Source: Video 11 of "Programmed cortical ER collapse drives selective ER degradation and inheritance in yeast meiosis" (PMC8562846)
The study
The authors film live budding yeast (diploid Saccharomyces cerevisiae, SK1 strain) going through meiosis and spore formation in sporulation medium, and ask how the endoplasmic reticulum (ER) and the proteins that tether it to the plasma membrane behave.

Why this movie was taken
It follows one tether together with the ER in a wild-type, untreated cell. Green is GFP-Ist2, an ER membrane protein that links ER to the plasma membrane. Magenta is mCherry-HDEL, a marker of the ER lumen; overlap looks white. There is no chromatin or spore membrane marker. Single panel, with parts of neighbouring cells in view. Wide-field (epifluorescence) time-lapse in a microfluidic chamber at 30 °C, deconvolved; the matching figure is a maximum projection of three central z slices. One image every 30 min for 16 h (33 frames); printed clock in hr:min. Scale bar 2 µm.

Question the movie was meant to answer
Where are Ist2 and the ER lumen marker in the cell over the course of meiosis, and does the distribution of either one change?

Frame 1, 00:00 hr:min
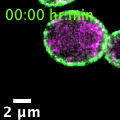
The budding yeast ER is one continuous membrane system: the nuclear envelope, a few interior tubules and sheets, and a cortical network held close to the plasma membrane. Ist2 is one of the tethers that hold it there, along with the tricalbins and the VAP proteins Scs2 and Scs22. It is anchored in the ER membrane, and other work shows that its long cytosolic tail reaches across the gap to bind plasma membrane lipids, including PI(4,5)P2 (PMC3392263). Ist2 therefore reports where contacts can form, while HDEL reports where the ER lumen is. Starvation drives this diploid through two meiotic divisions and then spore formation inside the mother cell, and the movie asks whether tether and ER stay at the cortex or move.

At the start the cell looks tethered all around. Ist2 forms a nearly continuous, slightly beaded rim with very little inside, as it does in the neighbours. A fainter, beaded HDEL rim follows it most of the way round, which supports ER lying under the plasma membrane. Much HDEL is also internal, including a strong curved band on one side. That band is probably perinuclear or interior ER, and the fainter haze may be out-of-focus ER or mCherry in the vacuole. The single undivided outline shows no spores; without a chromatin marker, the meiotic stage is unknown.

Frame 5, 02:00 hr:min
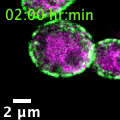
The cell keeps most of Ist2 at the cortex, but the tethered layer becomes less continuous. The rim is still closed at 01:00, then by 01:30 to 02:00 it thins and about a tenth of it opens into gaps, with Ist2 patches and short strands just beneath. The neighbour's rim becomes patchy too. HDEL still runs along the rim and is as strong under Ist2 as at the start, so tether and ER lumen have not parted. The cortical ER is probably opening into a looser network, or is seen slightly face-on because of a small focus shift; this is not detachment.

HDEL resolves into a ring just under 3 µm across at 00:30 to 01:00, supporting the earlier reading of the curved band as nuclear envelope. One round, HDEL-poor nucleus remains discernible at 02:00, so no division is evident, which fits a stage before meiosis I. The broad, diffuse HDEL signal beside it is brighter now and is probably the vacuole, where mCherry resists degradation after starvation-induced ER turnover.

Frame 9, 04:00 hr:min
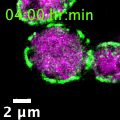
The cell separates its ER lumen from its tethers, and does so quickly. HDEL still follows the Ist2 rim at 02:30; by 03:00 it is no richer under Ist2 than in the gaps, and by 04:00 the HDEL under Ist2 is about half its 02:00 level. Ist2 meanwhile condenses into about six bright arcs that keep their cortical positions. Much of the cortical ER is therefore probably withdrawing while Ist2 stays, perhaps in small ER patches still bound to the plasma membrane and holding too little lumen marker to see. Both neighbours keep longer rims, so a general focus shift or bleaching is unlikely.

The interior changes abruptly. A single round nucleus persists to 03:00, and by 03:30 it is no longer distinct and HDEL forms several peripheral clumps, possibly ER gathered around dividing nuclei. By 04:00 the clumps give way to diffuse signal filling a body about 6 µm across, set back from some arcs. A swollen vacuole explains this better than vacuolar lysis, which would spread mCherry to the cell edge, whereas HDEL at the edge falls. In the companion film with a vacuole marker, an intact vacuole expands through the mother cell while Ist2 patches persist. Without chromatin or vacuole markers here, the division itself is not established.

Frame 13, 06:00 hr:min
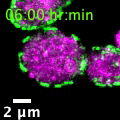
The cell holds its remaining tethers in place while the Ist2 layer becomes sparser. Long arcs shorten into separate patches, clearest where the lower arc splits in three, and gaps grow from about a fifth to two-fifths of the rim by 06:00, yet most patches keep their cortical positions. HDEL stays as low under these patches as in the gaps. Stable anchorage in small plasma membrane-bound ER domains explains this better than wholesale withdrawal of tethered ER.

Separation is not complete everywhere: beside the right-hand neighbour, HDEL and Ist2 overlap in a crescent from 04:30 to 05:30, weakening by 06:00. At 04:30 to 05:00 the crescent curves around a small compartment about 2 µm across, so it could be ER around a nucleus or a forming spore lying against the cortex, or residual cortical ER, merged by projection. On the opposite side, an Ist2 strand closes off a small HDEL-poor pocket at 05:30, of unknown identity.

The right-hand neighbour's upper rim breaks into patches between 05:00 and 05:30, suggesting the same programme running later. In the central cell, diffuse, mottled HDEL extends closer to the rim without a distinct nucleus, which fits a vacuole filling more of the cell, as the companion vacuole film shows at this stage. No spores are resolved.

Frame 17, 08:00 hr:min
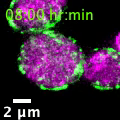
The cell begins to show compartments inside it, while Ist2 stays in cortical patches on the mother. From 07:00 a thin curved strand carrying both Ist2 and HDEL runs inside the left-hand arc and bounds a rounded body about 2.4 µm across; the body is still there at 07:30 and 08:00. At 07:00 to 07:30 the crescent beside the right-hand neighbour is likewise HDEL-rich on its inner face and Ist2-rich outside, and the inward offset on opposite sides argues against channel misalignment. These inner layers are probably the edges of young spores pressed against the mother cortex, with ER of their own. Cortical ER peeling away with part of its Ist2 is less likely, because it would not close into a lasting round outline. The right-hand neighbour shows paired layers along its lower edge, unexplained.

HDEL also forms a ring about 1.3 µm wide at 07:30, in the part of the cell facing the upper neighbour. That is half the width of the first nucleus, as expected for a gamete nucleus, but it is lost at 08:00. By 08:00 the crescent is broader and more Ist2 appears beneath the cortex, while softer rims in the upper neighbour suggest a focus change or rotation. The lower patches also rejoin, so their splitting by 06:00 was not simply one-way loss. Diffuse HDEL fills the rest of the interior.

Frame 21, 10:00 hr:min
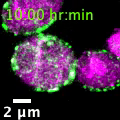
The cell now holds at least three rounded compartments, almost certainly young spores, while the brightest Ist2 stays outside them at the mother cortex. From 08:30 three bodies about 2.5 to 3 µm across keep fixed places: the left-hand one seen since 07:00, one facing the upper neighbour and one on the far side. Ist2 outlines them, and the left-hand outline becomes brighter and nearly closed by 09:00. HDEL is also raised along these edges, and by 10:00 a straight seam of both markers separates neighbours. Spores have therefore probably received ER and some Ist2 while the mother's own tethers are still in place. Nuclear envelope, or ER squeezed between spores, could add to the shared faces.

Inside the body facing the upper neighbour, an HDEL ring a little over 1 µm wide, seen at 07:30, returns from 08:30 to 10:00 and is probably a gamete nucleus. Partitioning does not exclude a large vacuole, since in the companion vacuole film the vacuole wraps around the spores. HDEL is also returning to the mother's Ist2 patches, roughly doubling there since 06:00, and the bright right-hand crescent carries both markers, consistent with ER kept outside the spores.

In the right-hand neighbour, HDEL gathers into a central mass, possibly ER around a nucleus or vacuolar signal, above an increasingly beaded lower Ist2 rim.

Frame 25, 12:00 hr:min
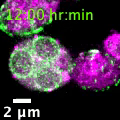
The cell has abruptly dismantled its mother-cortex tether layer, most likely by vacuolar lysis, which in other work coincides with the loss of material left outside spores (PMC6711709). Bright cortical Ist2 patches persist through 11:00. By 11:30 they are gone, replaced by diffuse GFP between spores, while diffuse HDEL spreads out to the cell edge, as a burst vacuole would allow. The upper neighbour keeps its sharp Ist2 arc, arguing against bleaching or a general focus shift. In the companion film with a vacuole marker, cortical Ist2 vanishes as the vacuole membrane signal becomes diffuse. Released proteases probably cut Ist2, freeing GFP, which resists them.

HDEL-rich spots at the mother periphery outlast the tether. At 10:30 to 11:00 they sit in Ist2 patches, showing that the retained patches did contain ER lumen; at 11:30 several stay in place and lose most of their Ist2. They are probably ER remnants in which mCherry persists.

Three spores stand out clearly. Their Ist2 outlines were already present at 11:00, so they are not simply GFP released by lysis; they brighten by about a fifth to two-fifths at 11:30, and that step may include freed GFP collecting around the spore walls. Inherited or newly made Ist2 in each spore's own cortical ER fits the earlier outline. A HDEL-edged body near the right-hand neighbour may be a fourth spore or residual ER; neither vacuole nor spore membrane is marked.

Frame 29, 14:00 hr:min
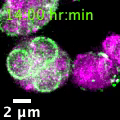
The spores keep nearly continuous Ist2 rims, while little of the mother's tether layer is left. Ist2 encloses three spores about 2.5 to 3 µm across, and since 12:00 the rims have brightened by at most about a tenth, so most of their Ist2 was in place by the time the mother's layer went. This steadiness fits a stable cortical ER in each spore built from inherited or early-made Ist2. HDEL gives only a weak, uneven edge along the rims, and released GFP at the spore wall may add to them. Diffuse GFP persists between spores. Several peripheral HDEL-rich spots also remain, some shifting place or dimming, so these ER remnants outlast the tether by at least two hours. The dim, HDEL-rich body near the right-hand neighbour keeps a faint GFP outline and is probably a fourth spore out of focus.

The upper neighbour repeats the abrupt loss: its Ist2 arc breaks up at 12:30 and gives way to diffuse GFP by 13:00, with small rounded compartments emerging later. This strengthens the case for programmed lysis. The right-hand neighbour, apparently later or stalled, keeps cortical Ist2 patches and a bright crescent of both markers.

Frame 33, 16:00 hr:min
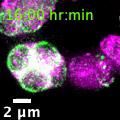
The spores keep their Ist2 rims, and then the mother remnant collapses around them, a likely step in ascus maturation; vacuole rupture is known to lead to compaction of the ascus (PMC10890087). At 15:00 to 15:30 Ist2 forms nearly closed rings around three spores, including inner faces, little changed in brightness since 14:00, while HDEL lies mostly inside. This fits tethered cortical ER in each spore, though some GFP at the spore wall is not excluded. The softer rims at 14:30 recover within 30 min and are probably a focus lapse. The dim fourth body shows a small HDEL ring at 14:30, probably its nuclear envelope, supporting a fourth spore. HDEL-rich spots are still present at the mother periphery at 15:00.

Between 15:30 and 16:00 the cell shrinks by roughly a tenth, its edge pulls straight between spores, and the space between them becomes intensely bright in both channels. Neighbours do not brighten, so exposure is not the cause. Such a rise is too fast for synthesis; condensed contents or autofluorescence of dying cytoplasm are likelier, so this is not evidence of Ist2 and ER gathering there. Asci in two companion films with other markers flash in the same way and then dim, with spore rims surviving, so this looks like a regular event. Outer spore rims survive here too.

The upper neighbour's compartments also gain Ist2 rims. In the right-hand neighbour, the crescent breaks into spots without resolved spores.

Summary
Yeast cortical ER is held under the plasma membrane by tethers such as Ist2, and gametogenesis remodels this arrangement before spores inherit their share. At 00:00 Ist2 formed a nearly continuous rim, with a beaded HDEL rim beneath it and more HDEL inside. The rim began to open from 01:30 with HDEL still following it. Between 02:30 and 04:00 HDEL stopped following Ist2, the single nucleus became indistinct, HDEL clumped and then turned diffuse, and Ist2 stayed in cortical patches. This fits cortical ER withdrawal during the divisions, though no marker stages them. A first rounded compartment appeared from 07:00 and three young spores, outlined by Ist2, by 08:30 to 09:00. Between 11:00 and 11:30 the mother's Ist2 patches vanished and diffuse GFP filled the space between spores, most likely through vacuolar lysis and proteolysis. The spore rims stepped up in brightness then and stayed nearly level, with a probable fourth spore. By 16:00 the mother remnant had shrunk around them.

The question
The movie answers partly. Both distributions change, and differently. Ist2 goes from a nearly continuous cortical rim (00:00) to separate mother-cell patches (04:00 to 11:00), with fainter spore outlines from 07:00 to 09:00; after 11:30 only the spore rims and diffuse GFP remain. HDEL leaves most of the cortex between 02:30 and 04:00, fills the interior diffusely, partly returns to the mother's Ist2 patches by 10:00 to 11:00, and later lies mostly inside and between spores, with some spots at the periphery. Separation is clearest from 03:00 to 06:00 and incomplete, because overlap persists beside the right-hand neighbour from 04:30. These changes cannot be staged directly; in the companion film with a chromatin marker, mother-cortex Ist2 is lost about 6 to 7 h after four nuclei form, which would put the second division near 04:00 to 05:30 here. Diffuse HDEL before 11:30 is probably largely vacuolar mCherry, and late diffuse GFP may be cleaved from Ist2.

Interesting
1. Spores acquire Ist2 outlines two to four hours before the mother's layer disappears (07:00 to 09:00, against 11:30). They may be building tethered cortical ER from inherited or early-made Ist2 while the mother's patches are left behind. The companion chromatin film also shows spore outlines before the loss. I am fairly confident of the order, less of the source; released GFP could add to the rims after 11:30. Photoconvertible Ist2 with a spore membrane marker would separate old from new protein, and electron microscopy would show contacts.

2. HDEL-rich spots at the mother periphery coincide with Ist2 patches at 10:30 to 11:00, lose most of their Ist2 at 11:30, and some spots are still present at 15:00. They may be excluded ER in which protease-resistant mCherry outlasts the tether. Bright HDEL spots without the ER membrane protein Rtn1 also appear in a companion film. Confidence is moderate. A second lumen marker, a vacuole membrane marker and a *pep4* mutant would test this.

3. The space between spores brightens sharply in both channels as the cell shrinks (15:30 to 16:00). This may mark collapse of dead mother cytoplasm during ascus maturation. Asci in two companion films do the same and then dim, so I am confident of the event but not its cause. Unlabelled cells would reveal autofluorescence; a viability dye and shorter intervals would time death against shrinkage.

